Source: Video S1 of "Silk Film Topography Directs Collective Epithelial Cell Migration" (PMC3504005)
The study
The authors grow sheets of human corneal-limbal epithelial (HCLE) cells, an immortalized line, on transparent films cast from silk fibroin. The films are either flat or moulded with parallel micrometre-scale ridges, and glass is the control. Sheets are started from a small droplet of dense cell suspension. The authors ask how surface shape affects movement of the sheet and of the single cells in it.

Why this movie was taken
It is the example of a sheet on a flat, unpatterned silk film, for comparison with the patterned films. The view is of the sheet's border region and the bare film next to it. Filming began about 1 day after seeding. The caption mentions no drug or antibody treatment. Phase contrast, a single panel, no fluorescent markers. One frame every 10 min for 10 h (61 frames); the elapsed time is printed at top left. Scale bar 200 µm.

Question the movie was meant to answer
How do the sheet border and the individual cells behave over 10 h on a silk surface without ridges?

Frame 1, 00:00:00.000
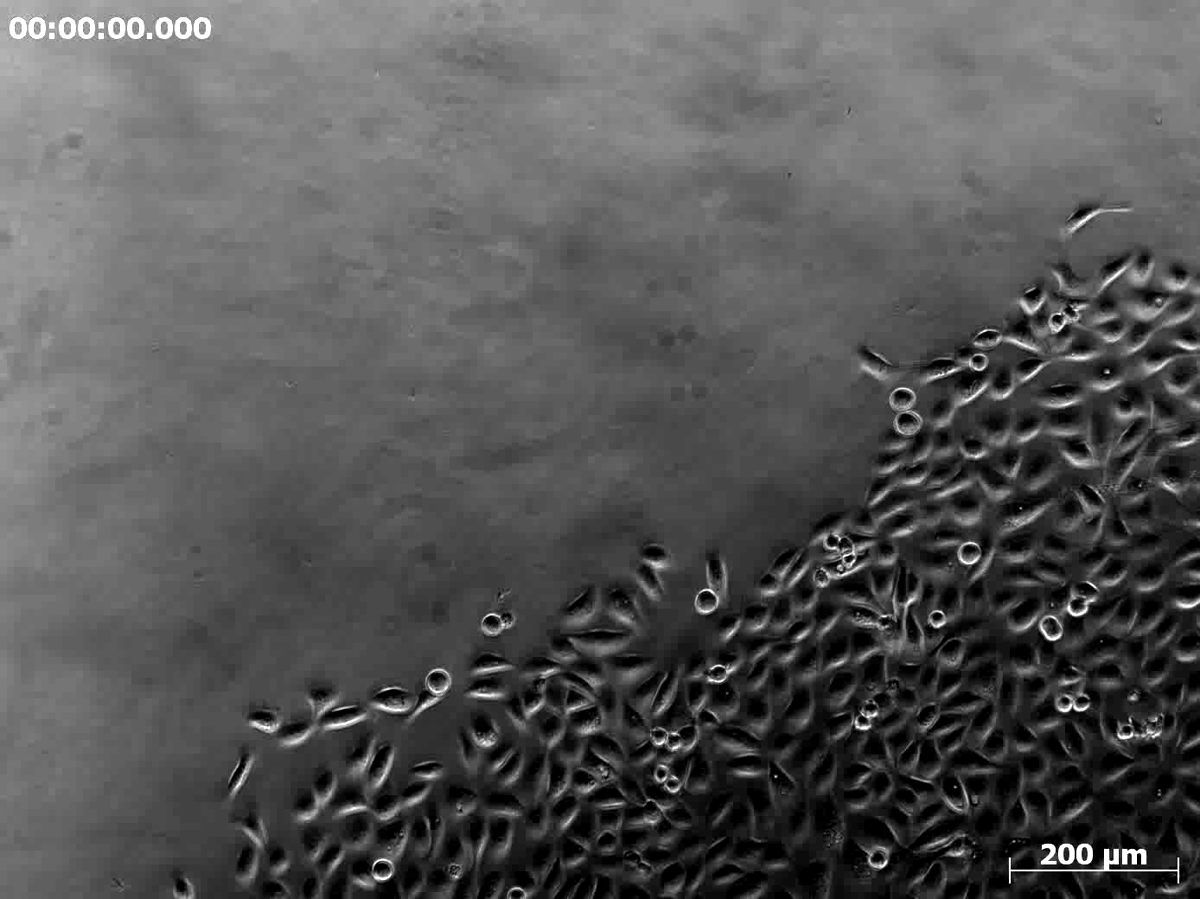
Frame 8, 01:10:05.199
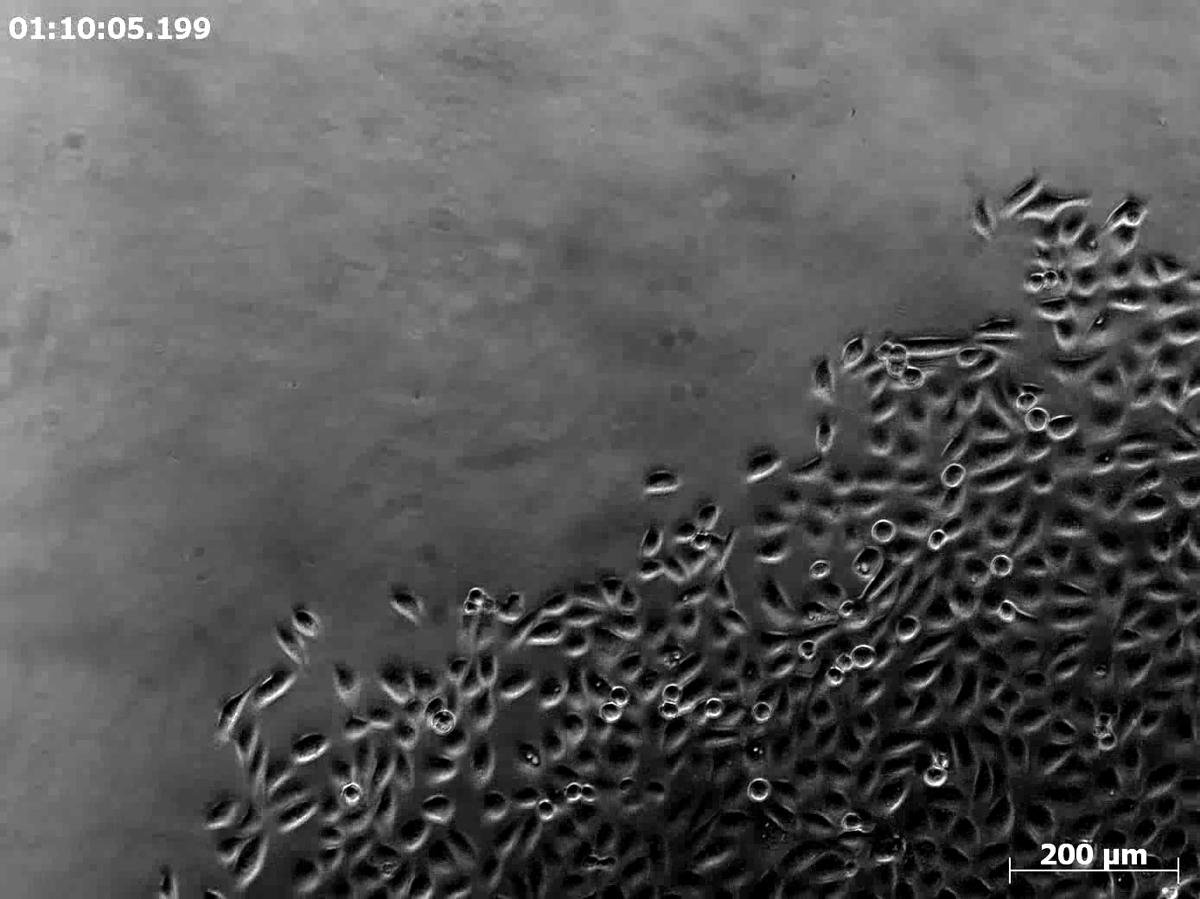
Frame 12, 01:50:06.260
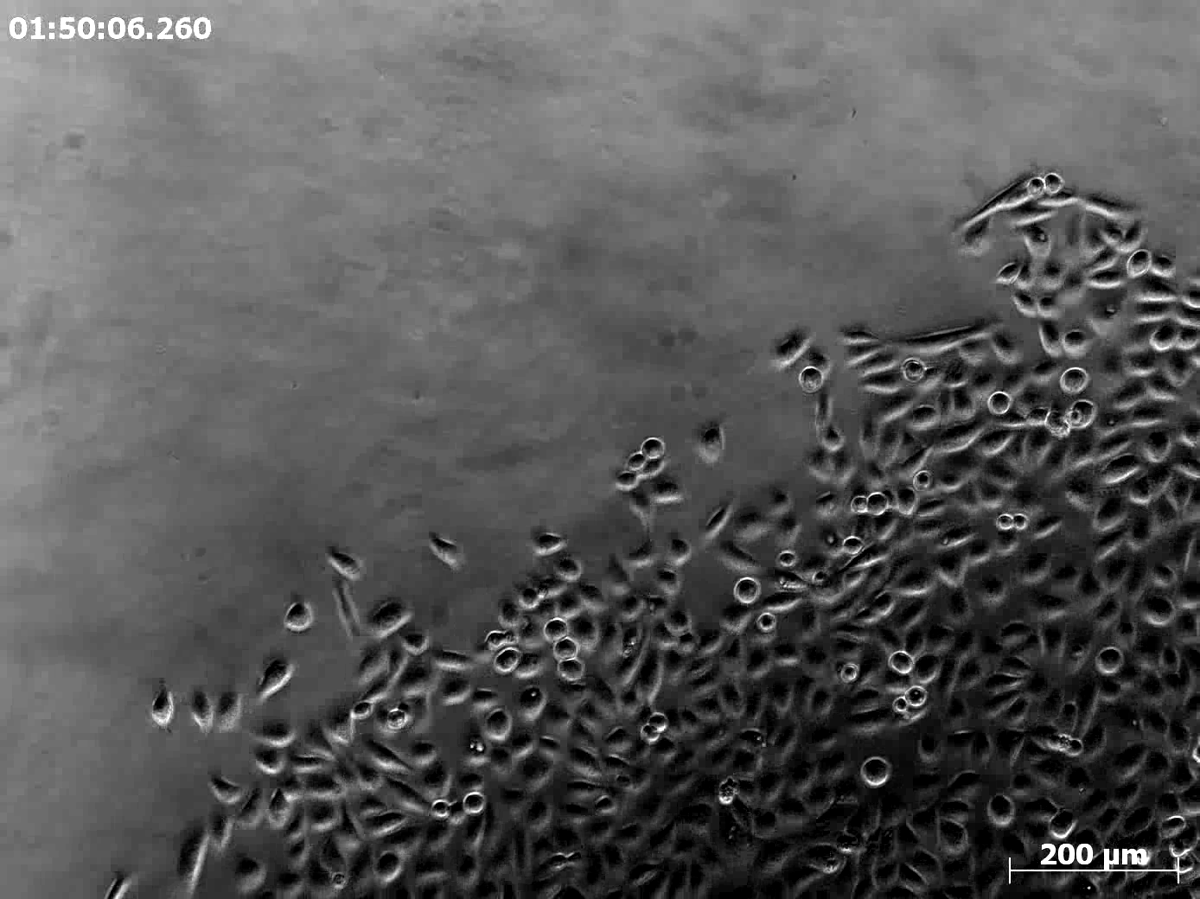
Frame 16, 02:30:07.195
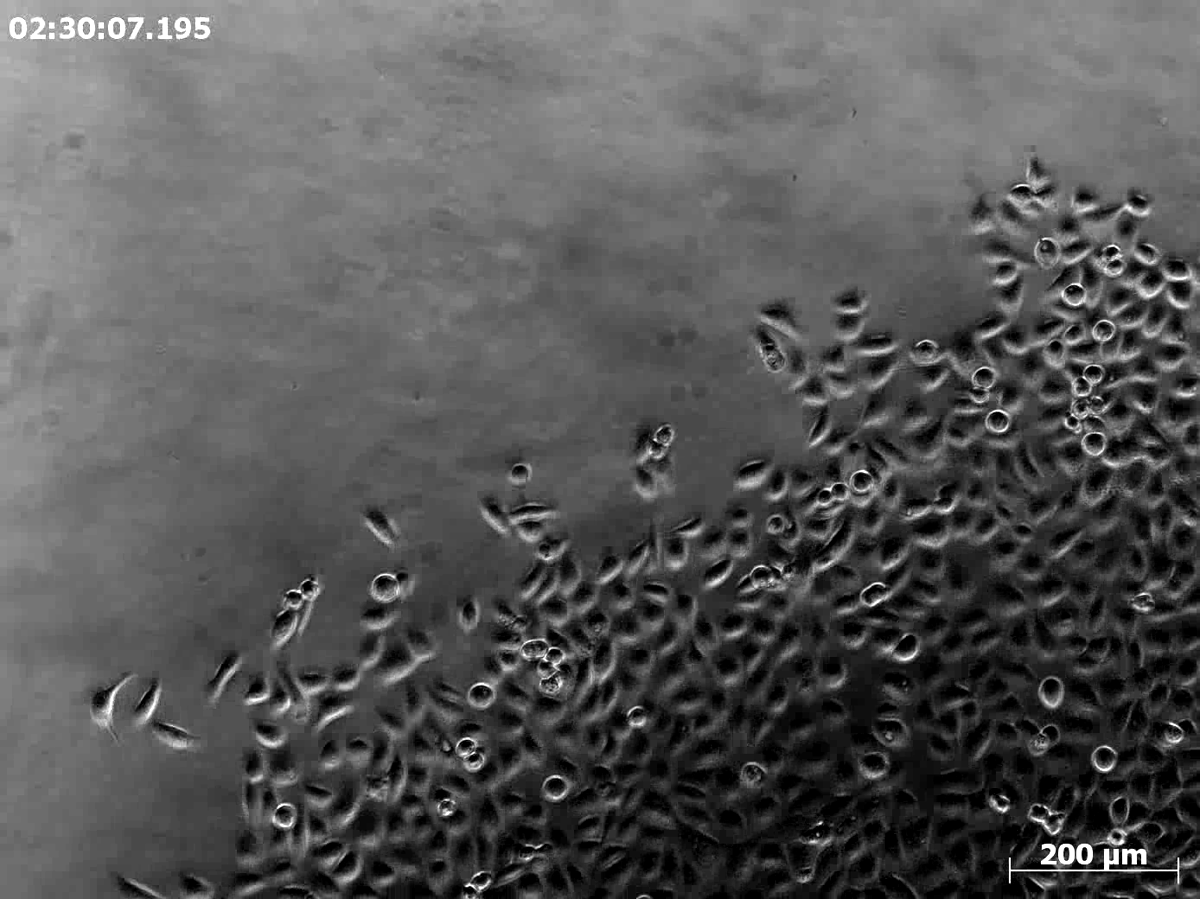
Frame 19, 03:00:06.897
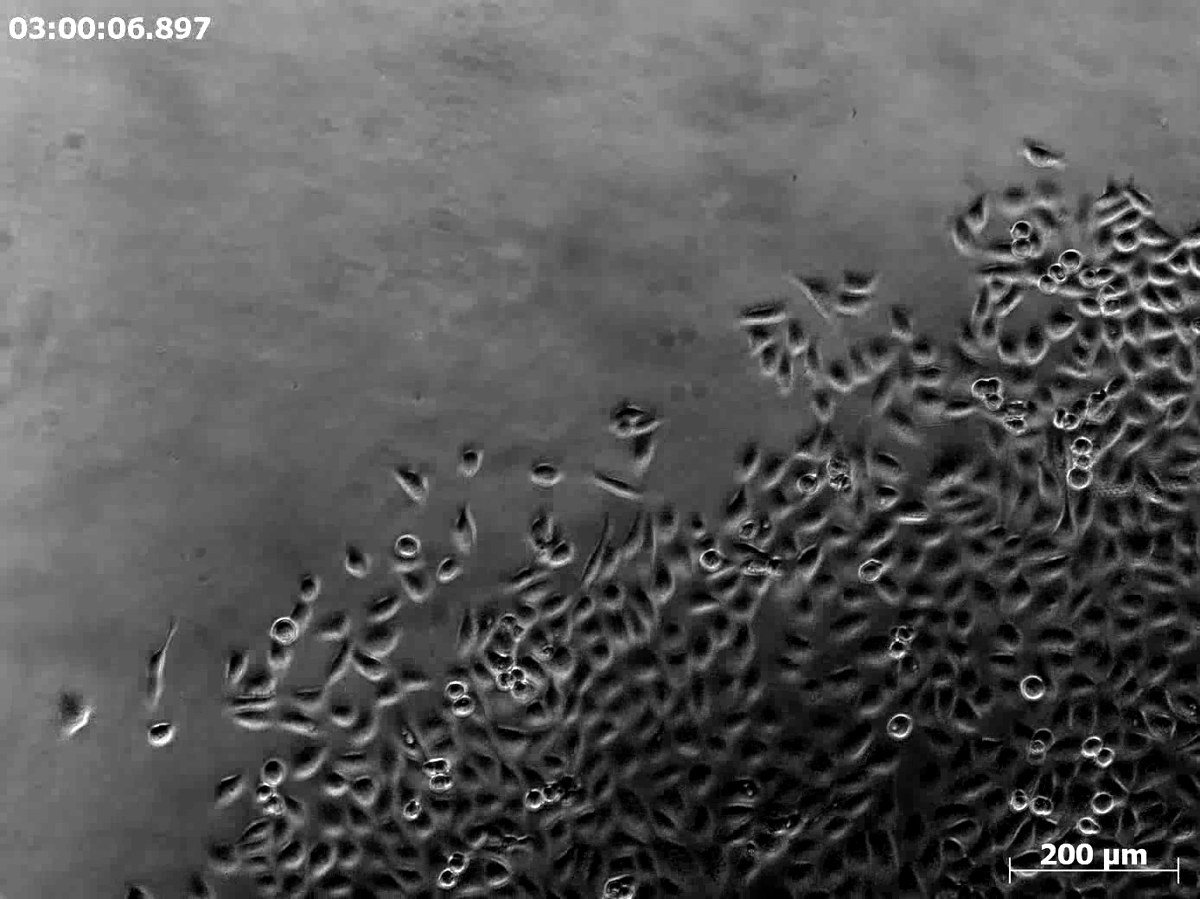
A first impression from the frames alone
The crowd keeps a strongly oblique common course for 10 h, with a large component along the border. Seen: the notes measure about 65 µm/h in nearly one direction, toward the lower flank as well as outward, while mean border advance is about 40 µm/h. Marks on bare film stay fixed, so stage drift does not explain it. Inference: much of the interior motion is sliding parallel to the edge and does not simply feed the front. A droplet-seeded sheet could be circulating as a whole, perhaps with a preferred handedness, or could be drawn toward a faster front or away from a denser region outside the view. Without ridges, a lasting tangential flow is not explained by the background.

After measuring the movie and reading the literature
Cells behind the sheet's edge slide sideways
In the one filmed sheet of corneal cells on smooth silk, cells at the border move outward on average, while the crowd deeper inside drifts for all ten hours at about 45 degrees to the outward direction, roughly half of its motion running along the border.

What cannot be tested comes first: there is one flat-film movie, one window of one sheet, and no view of the droplet centre. Cause and generality are therefore open.

A spreading sheet might be expected to carry its cells outward. Here the border does advance, about 36 µm/h along its normal, but the crowd behind it travels obliquely. More than 100 µm inside, the mean velocity is 45-51 µm/h, almost straight left in the image, while the border runs about 30° from horizontal. Split against the border fitted in each frame, that is 32 µm/h outward and 36 µm/h sideways, the sideways part keeping its sign in 60 of 60 intervals. Bare film does not move, an imposed shift is recovered, and scrambled pairs show no such flow. Of 85 patch tracks that lasted, 89% drift the same way along the border. The reader's 65 µm/h is the mean speed, not the mean vector.

Depth matters. At the margin the sideways part averages zero, with windows split evenly between the two senses. It climbs to 26 µm/h at 100-150 µm and about 42 beyond 300 µm, while outward speed stays near 30-35 µm/h out to 400 µm and then falls to 21. The interior thus slides past a margin layer some 200-300 µm wide. The average outward part is close to border advance, although it fell from about 50 to 25-28 µm/h during the film.

Why is untested. A faster lower flank is unlikely: it moves 24-31 µm/h, slower than the flow behind it. Density counts show no trend but are crude. Faint film texture lies near the flow direction, but motion on bare film crosses it. An offset droplet centre would make the flow partly radial and is not excluded. Interior curl is near zero in frames 20-60, against a closed vortex in view. Handedness is not supported: the ridged-film movies have weaker sideways flow of opposite senses, and one lacks the depth profile.

The source paper plots long tracks from what appears to be another flat field and calls them radial; I found no outward/along-border split. The pattern itself is known: expanding MDCK sheets have radial tracks at the boundary and tangential ones inside, in either sense about equally, and keratinocyte sheets stream over millimetres.

I conclude that the motion is real and most likely ordinary self-organised streaming, seen once in corneal cells on silk. Whole-droplet velocity maps of several flat sheets would decide between vortex, stream and offset centre.

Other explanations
(1) Radial spreading seen against a locally oblique border (droplet centre to the right). For: the lower-left flank faces left; leftward speed increases to the left (du/dx 0.013-0.020 /h); Fig 5B tracks of another flat field run towards its front. Against: tangential stays 24-42 µm/h about fitted-circle centres, but those fits are unreliable. Not excluded; about 25%. (2) Pull from a faster front. For: rows 300-540 px show the border moving left at 71-88 µm/h, above the flow; but a 30° border advancing 36 along its normal gives ~72 leftward by geometry alone. Against: the lower-left flank moves left at 24-31 µm/h, slower than the ~50 flow behind it. About 5%. (3) Density gradient: crude counts 730-990/mm2, no consistent trend; the detector was not validated and the region outside the view is unseen, so not excluded. (4) Grain in the film: for, bare texture is streaked along image x (coherence 0.2-0.35, 2-10°), near the flow direction, and interior texture is elongated at 158-167° (may be compression or shading). Against: 166 moving windows on bare film average (-3,-32) µm/h, across the streaks (windows, not counted cells), and the text reports flat films without significant roughness. About 5%. (5) Stage drift or PIV artefact: excluded.

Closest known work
Nearest: PMC7498264 (opened in passages): expanding MDCK sheets, tracks primarily radial in the boundary zone and mainly tangential in the centre, tangential displacement falling toward the outer zone, radial part insensitive to it, rotation sense about 50:50 in 68 tissues. Same: margin/interior difference with undisturbed expansion. Differs: MDCK, whole tissues, closed vortices. Left as new: only the cell type and substrate (HCLE on silk), in one window. PMC6131553 (opened in passages): human keratinocytes, millimetre-scale one-direction migration without wound edge, EGFR-dependent; medium here contains EGF. Differs: restimulated quiescent sheets. PMC11023523 (abstract only): growth-factor-induced polar order. PMC7283219, PMC6365498 (openings only): corneal sheets; jamming and differentiation.

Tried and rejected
Circle fit for a true radial direction: early fits diverge to a straight line, later centres wander. Density by dark-blob counting: noisy, no trend. Velocity-fluctuation correlation 0.24 at 50 µm and ~0 by 200 µm, so long-range order is only in the mean flow. Closed vortex: interior curl near zero in frames 20-60. Handedness: S1 and S2 opposite. Same depth profile in S2: absent. First runs that printed nothing or stopped part-way were repeated in smaller jobs.

